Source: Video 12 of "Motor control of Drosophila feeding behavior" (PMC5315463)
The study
The authors describe the muscles and motoneurons of the adult Drosophila proboscis (the feeding organ, made up of rostrum, haustellum and labella). They use Gal4 driver lines to switch small sets of neurons on or off in living flies and film what the proboscis does.

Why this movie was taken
It is an activation test of one driver line from their screen, GMR81B12-Gal4, which drives the red-light-gated channel Chrimson. It is a side view of an adult fly (2-10 days old, raised on retinal food, mounted on a glass coverslip) in a dark room. The sequence is control light (475 nm, blue), activation light (633 nm, red), then control light again. The image colour is the illumination, not a fluorescent marker. The caption mentions no sugar stimulus. Single panel; no labels, clock or scale bar. The camera recorded at 25 or 50 frames/s; playback speed is not stated and many frames are repeats, so real timing is unsure.

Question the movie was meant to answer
Does the posture of the proboscis, or any part of it, change when the light switches between control and activation wavelengths, and if so which part, how, and does it reverse?

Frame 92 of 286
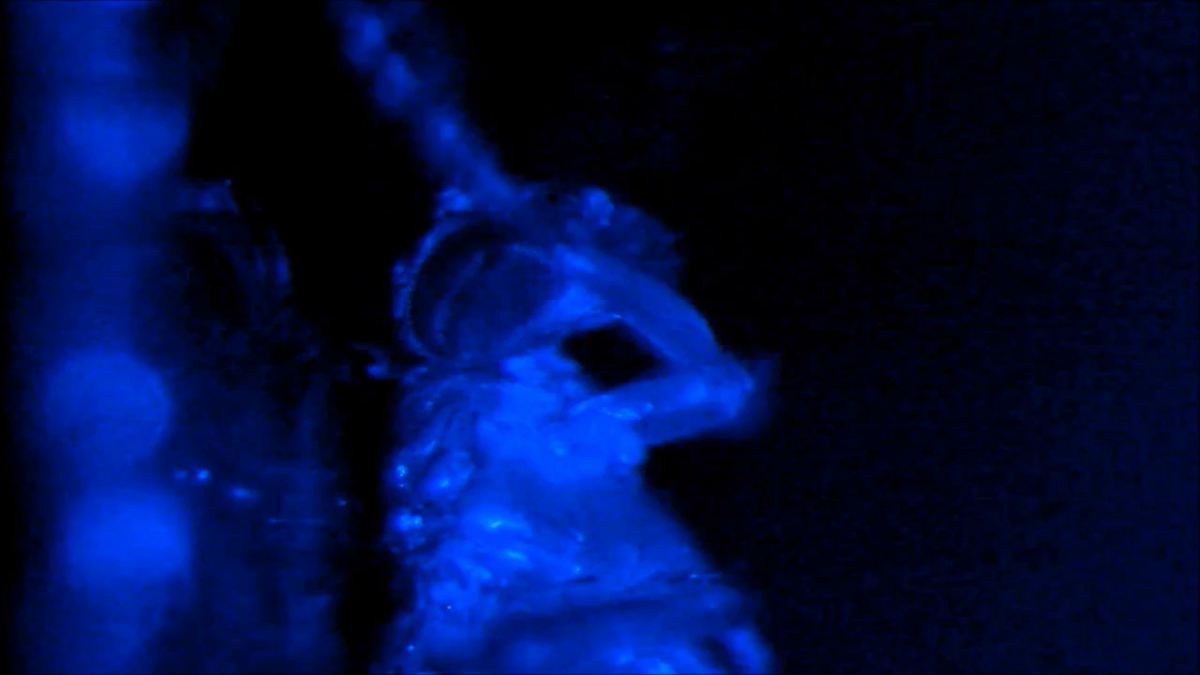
The adult fly's proboscis is a jointed feeding tube: the rostrum attaches to the head, the haustellum hinges onto it, and the paired labella form the tip. Work on fly feeding shows that separate muscles, each driven by only a few motoneurons in the brain's feeding centre, move these joints. Taste input normally recruits them in sequence to protract the rostrum, extend the haustellum and spread the labella, and antagonist muscles fold the organ away again. Here, GMR81B12 neurons carry Chrimson, a cation channel that needs the dietary retinal. Red light should depolarize them without any taste cue, showing which part of that sequence they can drive.

The fly is now in control light, so Chrimson should be driven only weakly, although its spectrum has a tail into blue. No proboscis clearly projects free of the head, so it is probably retracted beneath the eye, the expected resting posture. The bent limb in front of the head is probably a foreleg: it folds back to the thorax, and a beaded, tarsus-like strand continues past the head. It may hide the rostrum, and an already partly extended proboscis cannot be fully excluded. One frame sets the baseline posture but cannot show whether it is stable.

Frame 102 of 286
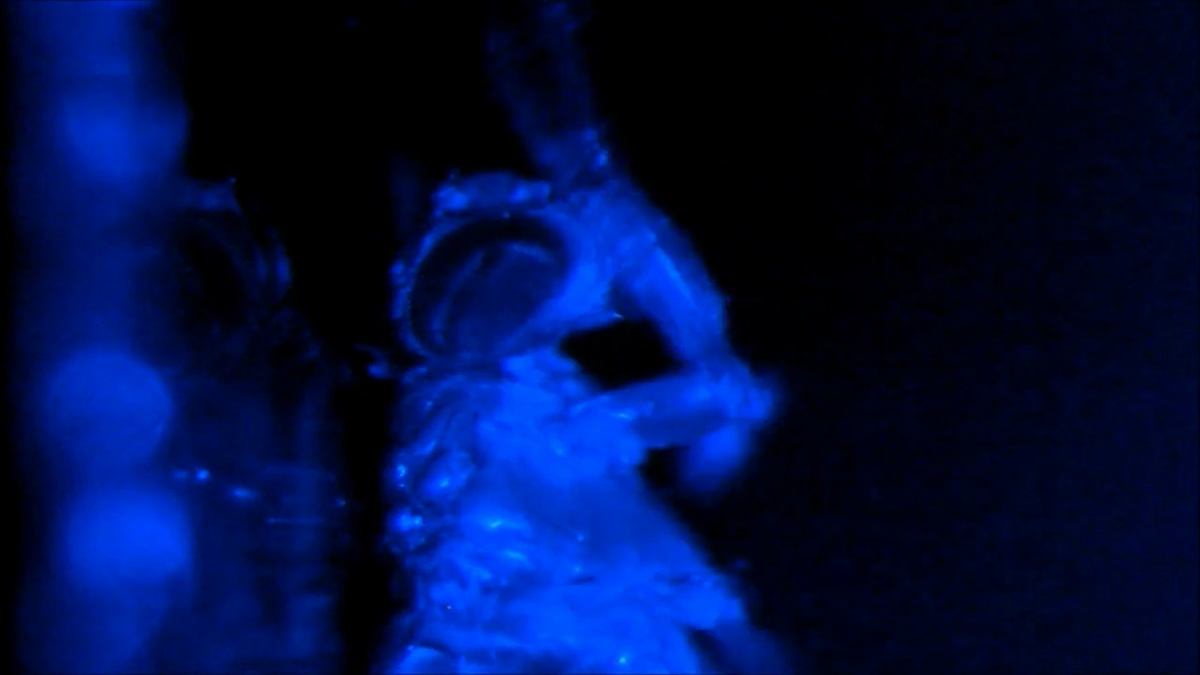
The fly is moving its legs under control light, so limb movement belongs to the baseline and is not evidence of red-light activation. The near foreleg shifts away from the eye, with its tarsus swinging forward past the front of the head, while the eye and head stay almost fixed. The independent, jointed motion supports the earlier reading that this limb is a leg. A blurred limb appears briefly beside the bend, probably the opposite foreleg, and the limbs lower on the body also change position. Leg motoneurons in the ventral nerve cord drive such movements. They are probably spontaneous struggling or grooming attempts, although weak Chrimson activation by the control light cannot be excluded.

With the eye uncovered, the face and the underside of the head are clearer, and no haustellum or spread labella can be made out projecting from them. This supports a retracted proboscis, but the foreleg still crosses the face and could hide a small rostrum movement.

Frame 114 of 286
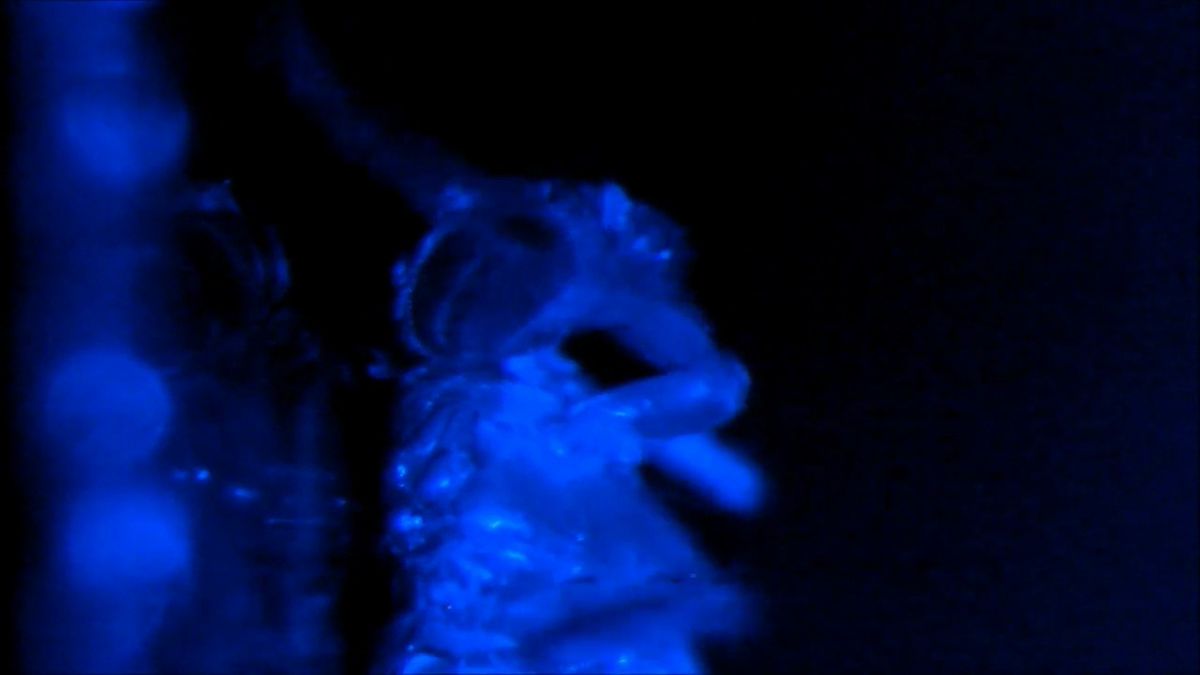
The fly sweeps its near foreleg back across its head, still under control light. The tarsus stays in front of the head at first, then swings quickly over the eye and slows as it settles pointing back past the top of the head. The tibia again crosses part of the eye, while the knee moves much less, so the motion comes mainly from joints at and beyond the knee. The opposite foreleg moves independently and ends up below the bend. A backward stroke resembles head grooming, but a single pass could equally be struggling, and contact with the head cannot be confirmed.

The stroke uncovers a rounded, bristly mass at the front of the head, with a short pale lobe beside it. This is probably the folded proboscis, labella tucked back against the haustellum, with a maxillary palp next to it. It appears as the leg leaves, so it was hidden rather than newly protruded. Its compact outline supports a retracted baseline despite vigorous leg activity.

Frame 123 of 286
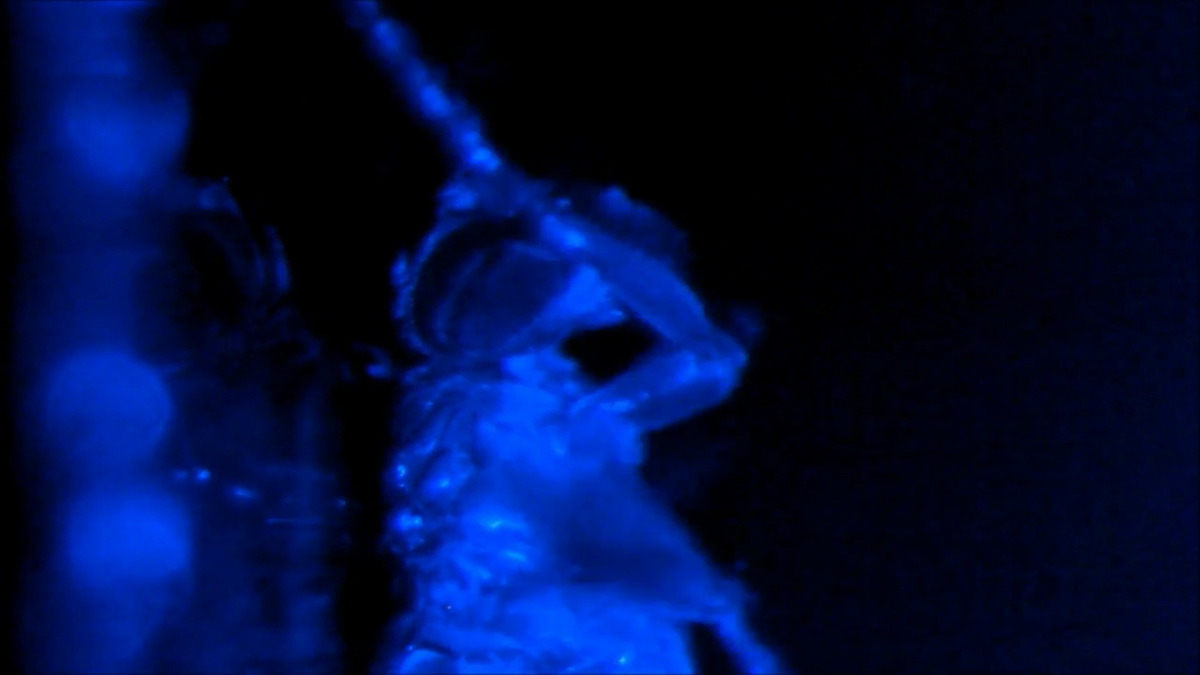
The fly lifts its near foreleg off its head and puts it back, still in control light. The tarsus first rocks over the top of the head, then the leg drops quickly in front of the face and returns just as fast, with the tarsus again pointing back past the eye. Alternating flexor and extensor drive from leg motoneurons probably produces this. The return to the same place fits head grooming somewhat better than one stroke did, but the opposite foreleg and a lower leg also move, without clear coordination, so struggling remains possible.

While the leg is away, the folded proboscis shows the same rounded, bristly outline as before, with its tip still turned back toward the thorax. The unchanged outline shows that the labella stay tucked while the legs work hard, which strengthens the retracted baseline. The blurred leg still covers the area just below the mass, so a small movement there could be missed.

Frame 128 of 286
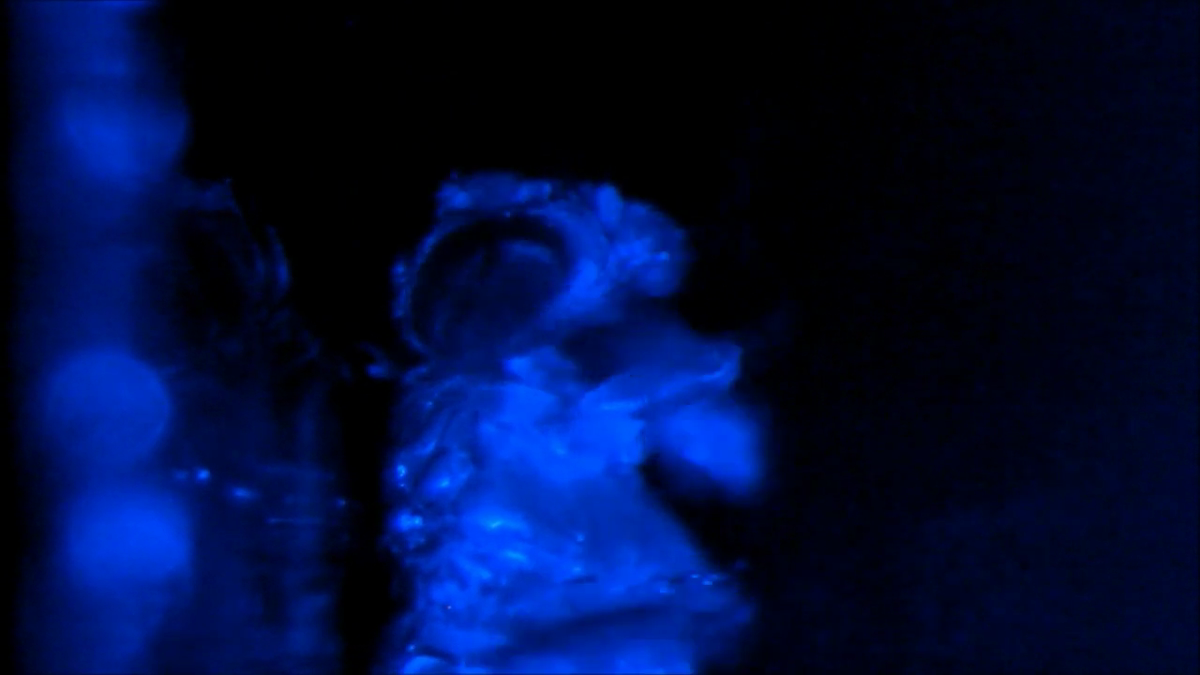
The fly repeats the foreleg stroke over its head, still in control light. The near tarsus leaves its backward position, blurs in motion, returns to nearly the same line past the eye, then swings off again, leaving the eye uncovered. The knee barely shifts until this last swing, so the drive still comes mostly from the joints at and beyond it. Recurrence along one path favours rhythmic head grooming, which in flies is generated by ventral cord circuits under descending control. Struggling remains possible, because a lower leg also pulls in.

A defocused, rounded structure appears below the knee and persists. Labella can also look rounded, but it lies by the thorax with no visible link to the head, so it is more likely the opposite foreleg.

The folded proboscis keeps its compact outline at the front of the head, and the space directly ahead of it is empty. Neither haustellum nor labella extend here, although the blurred tibia still hides the underside of the head, where a small movement could occur.

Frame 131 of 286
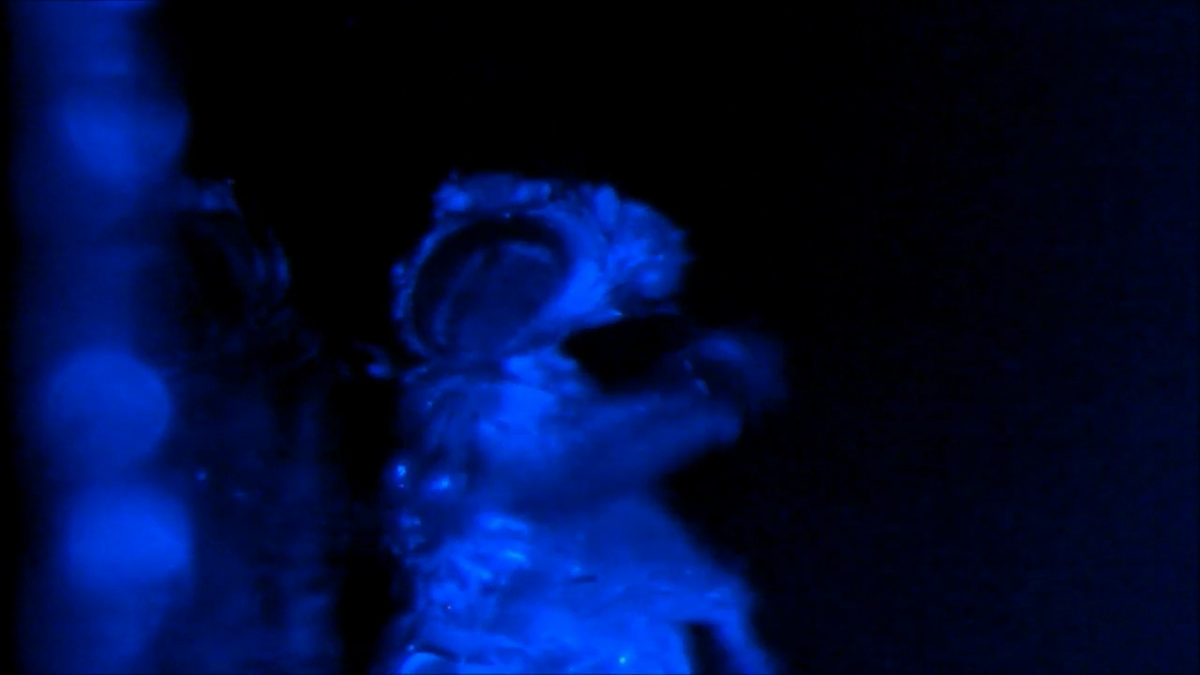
The fly keeps moving its forelegs under control light, and the movement finally exposes the underside of its head. One foreleg first reaches forward from the thorax and folds back so that its distal part meets or overlaps the lower face. That part then swings away, leaving clear space between limb and head. Because it separates from the head yet stays continuous with the leg, it is not a protracted rostrum or haustellum. The rounded structure below the knee is gone, which favours a mobile foreleg over labella. A defocused limb also reaches forward lower down and then withdraws, while a lower leg swings off the body. Movement of several legs at once makes struggling at least as likely as the head grooming favoured earlier.

The folded proboscis is now free of legs and keeps its compact, rounded outline at the front of the head, its distal end still turned back toward the thorax. Background shows below it, with nothing projecting. This is the clearest view so far of the retracted baseline: rostrum in, haustellum flexed and labella tucked.

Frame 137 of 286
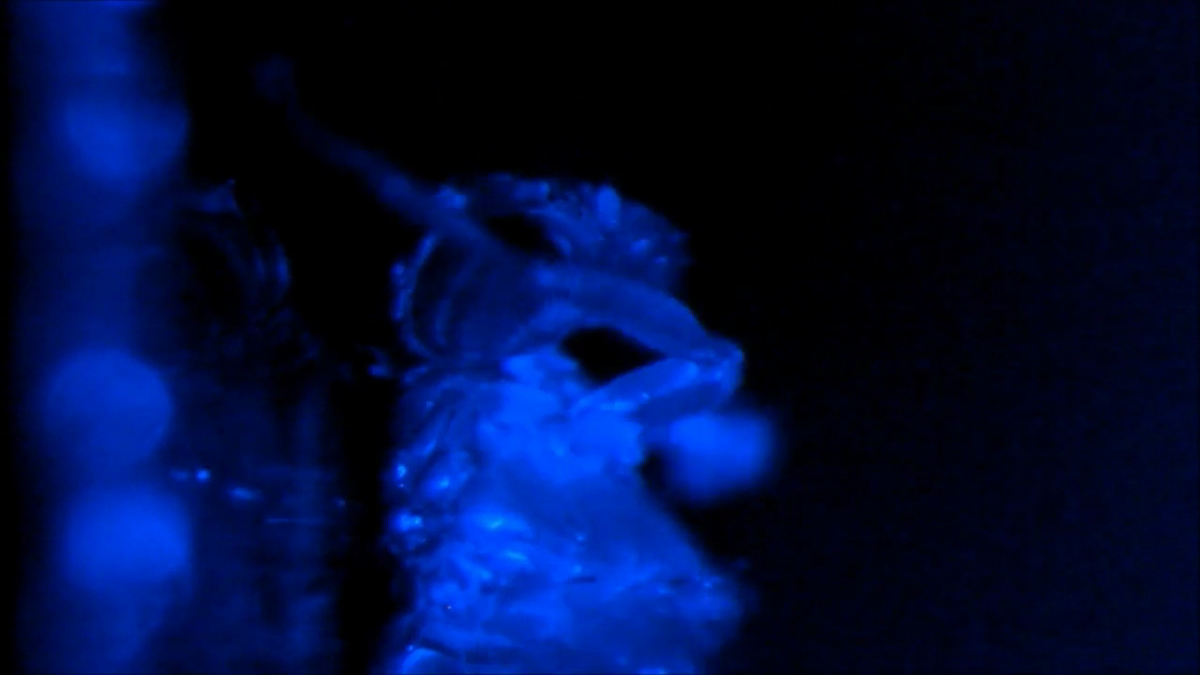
The fly swings both forelegs up over its head, still in control light. The legs first drop, then rise quickly in a blur, and two faint tarsi appear above the head. The near leg then settles into its old posture, tibia across the eye and tarsus pointing back, while the opposite leg drops away. Near-simultaneous raising suggests that leg motoneurons on both sides of the ventral cord were recruited together. Flies often sweep the head with both forelegs, so this moves the balance back toward grooming, although struggling is not excluded.

The rounded structure below the near knee returns as the opposite foreleg descends. This supports its identification as that leg's defocused knee rather than labella.

While the legs are lowered, the underside of the head is again open. A faint strand crosses in front of the lower face but is gone moments later. It is probably a moving tarsus, though its base is not resolved. No sustained rostrum or haustellum extension is visible, so the retracted baseline stands.

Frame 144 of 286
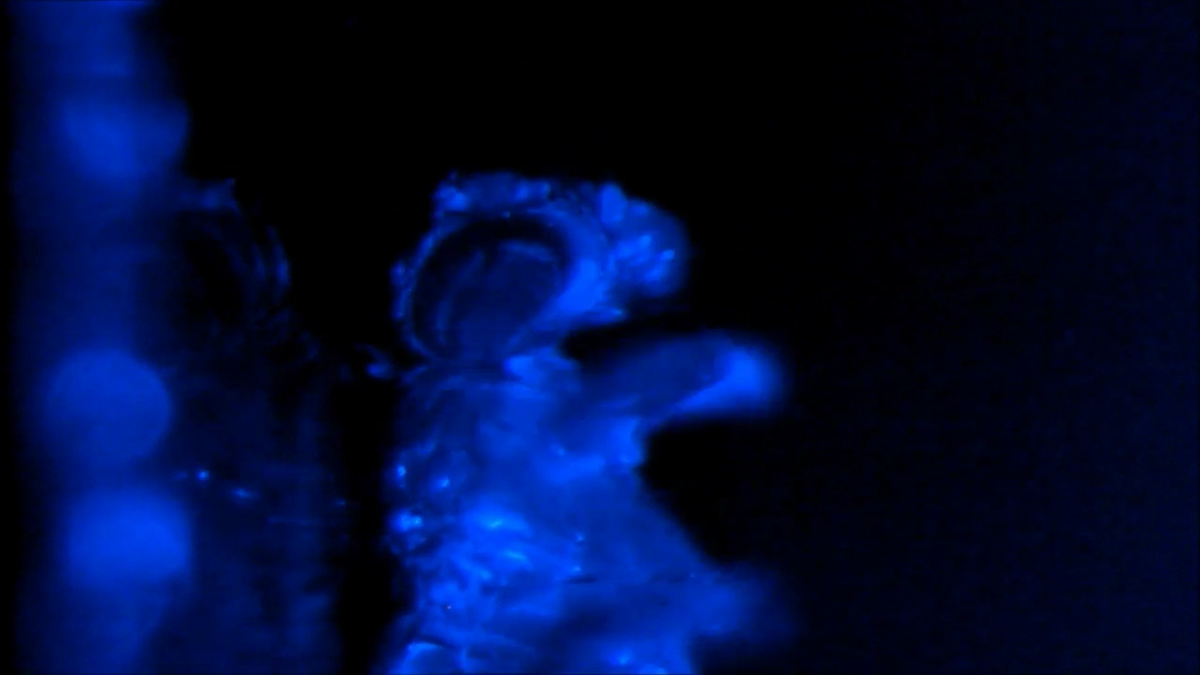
The fly shifts both forelegs again under control light, then takes the near one off its head. The near tibia slides down across the eye while its tarsus still points back, and the knee hardly moves. The opposite foreleg rises until its defocused bend sits just behind the near knee. The rounded structure therefore looks more clearly like that leg's knee, not labella. The near leg then swings away abruptly, and a lower leg also moves. Leg motoneurons on both sides are probably active together, as in grooming, but struggling remains possible.

With the eye and cheek uncovered, a blunt, blurred limb projects beneath the head. It could be mistaken for an extended proboscis, but it arises from the thorax, and a dark gap separates it from the lower face. It is probably one foreleg, or both overlapping, with the far segments folded or blurred out. No haustellum or labella extends from the head, so the retracted baseline holds before red light.

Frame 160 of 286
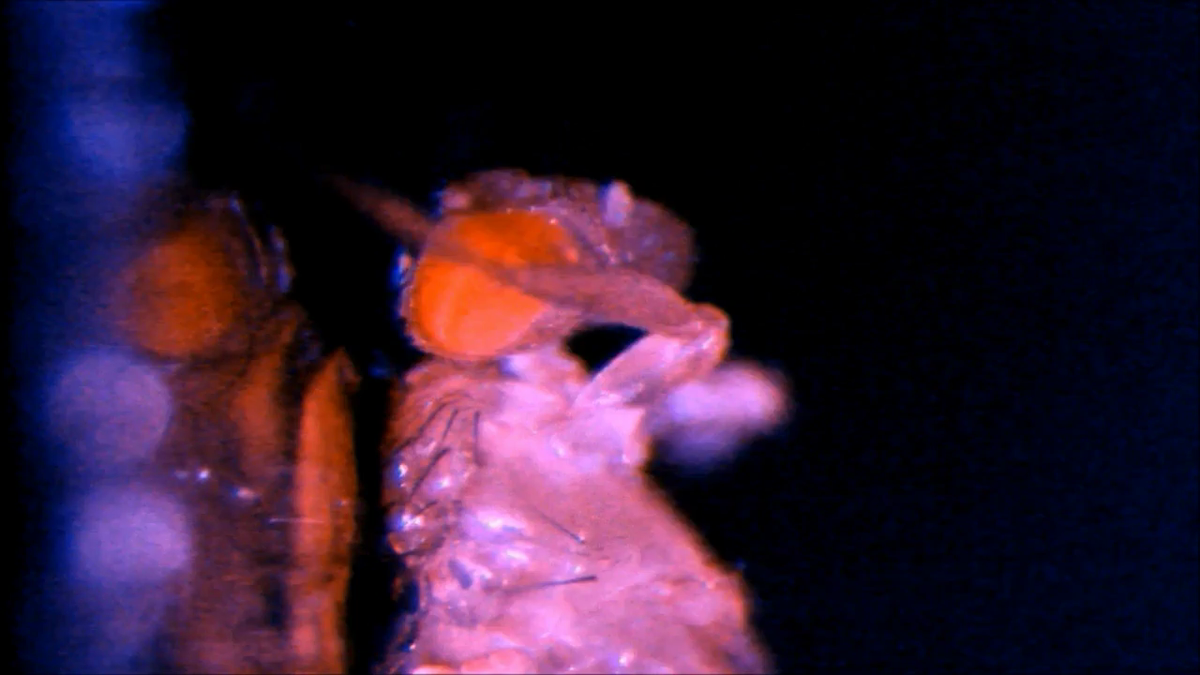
The red light has just come on, so Chrimson in the GMR81B12 neurons should now be strongly driven, but the proboscis shows no response yet. Just before the switch, the near foreleg leaves the head again and uncovers the same compact, bristly mass, the folded proboscis, with a dark gap below it. In the first red-light view the mass keeps that rounded outline, with no part projecting, although the tibia covers its lower edge. Chrimson opens within milliseconds, but this is probably too soon after onset for muscle to have moved the organ.

The near foreleg has folded back across the eye, its tarsus pointing past the head. The blurred, rounded structure beside its knee matches the opposite foreleg's knee seen earlier, rather than labella. Both forelegs also rose together shortly before the switch, in control light, so this posture probably continues the grooming or struggling and cannot be credited to the activated neurons. The brighter eye reflects the new illumination, not neuronal activity.

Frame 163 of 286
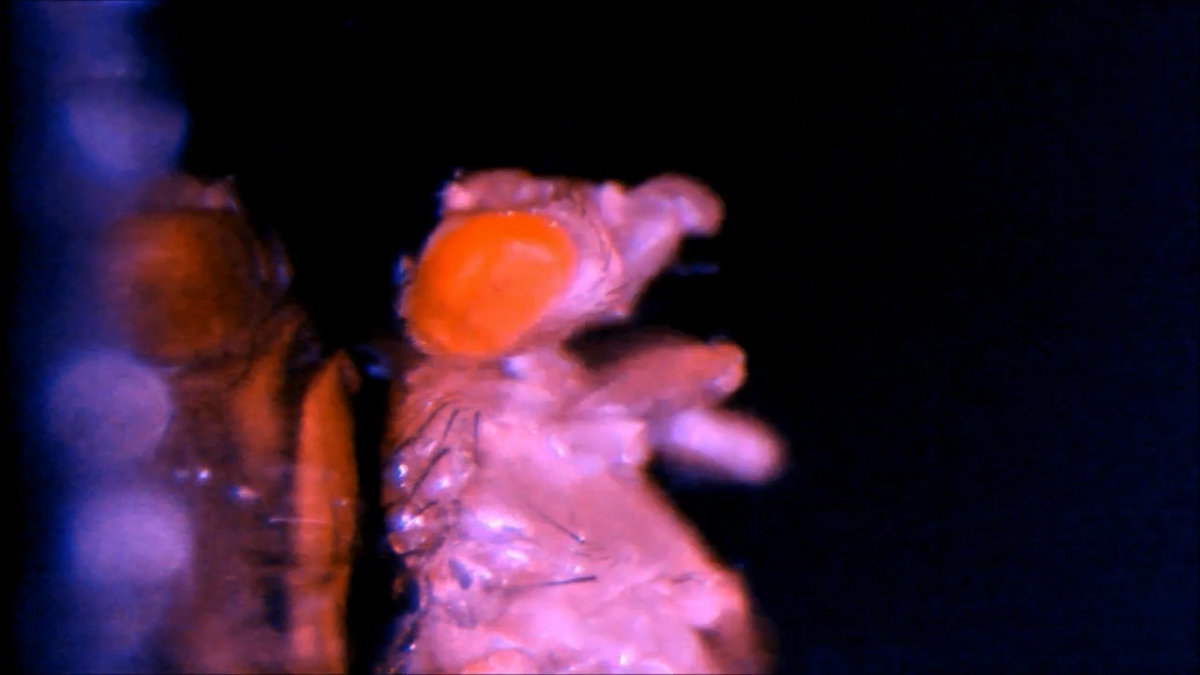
The fly unfolds the distal part of its proboscis within two new images of red-light onset, the first response to driving the GMR81B12 neurons. The rounded mass first shows a crease, then its far end swings forward and outward, away from the thorax. The lower side of the proboscis is left exposed as a short stalk with a lobed, hooked tip. The stalk joins the head rather than either foreleg. The hook is most simply the labella turning out on the end of a still flexed haustellum.

The short pale lobe beside the mass, probably a maxillary palp, stays in place. The palps sit on the rostrum, so a rostrum protraction should carry them outward, as happens in this study's GMR18B07 movie. This argues for labellar extension rather than rostrum protraction. Other work found the labellar extensor motoneuron mn6 in GMR81B12, together with mn10 and sometimes mn1, but not the rostrum protractor mn9 (PMC7316511). Direct depolarization of mn6 is therefore a likely cause, though these frames do not show the neurons. Some haustellum movement may contribute.

The near foreleg also drops off the eye, as it did in control light. An overlapping tarsus remains possible, so the projection must persist and reverse to tie it to red light.

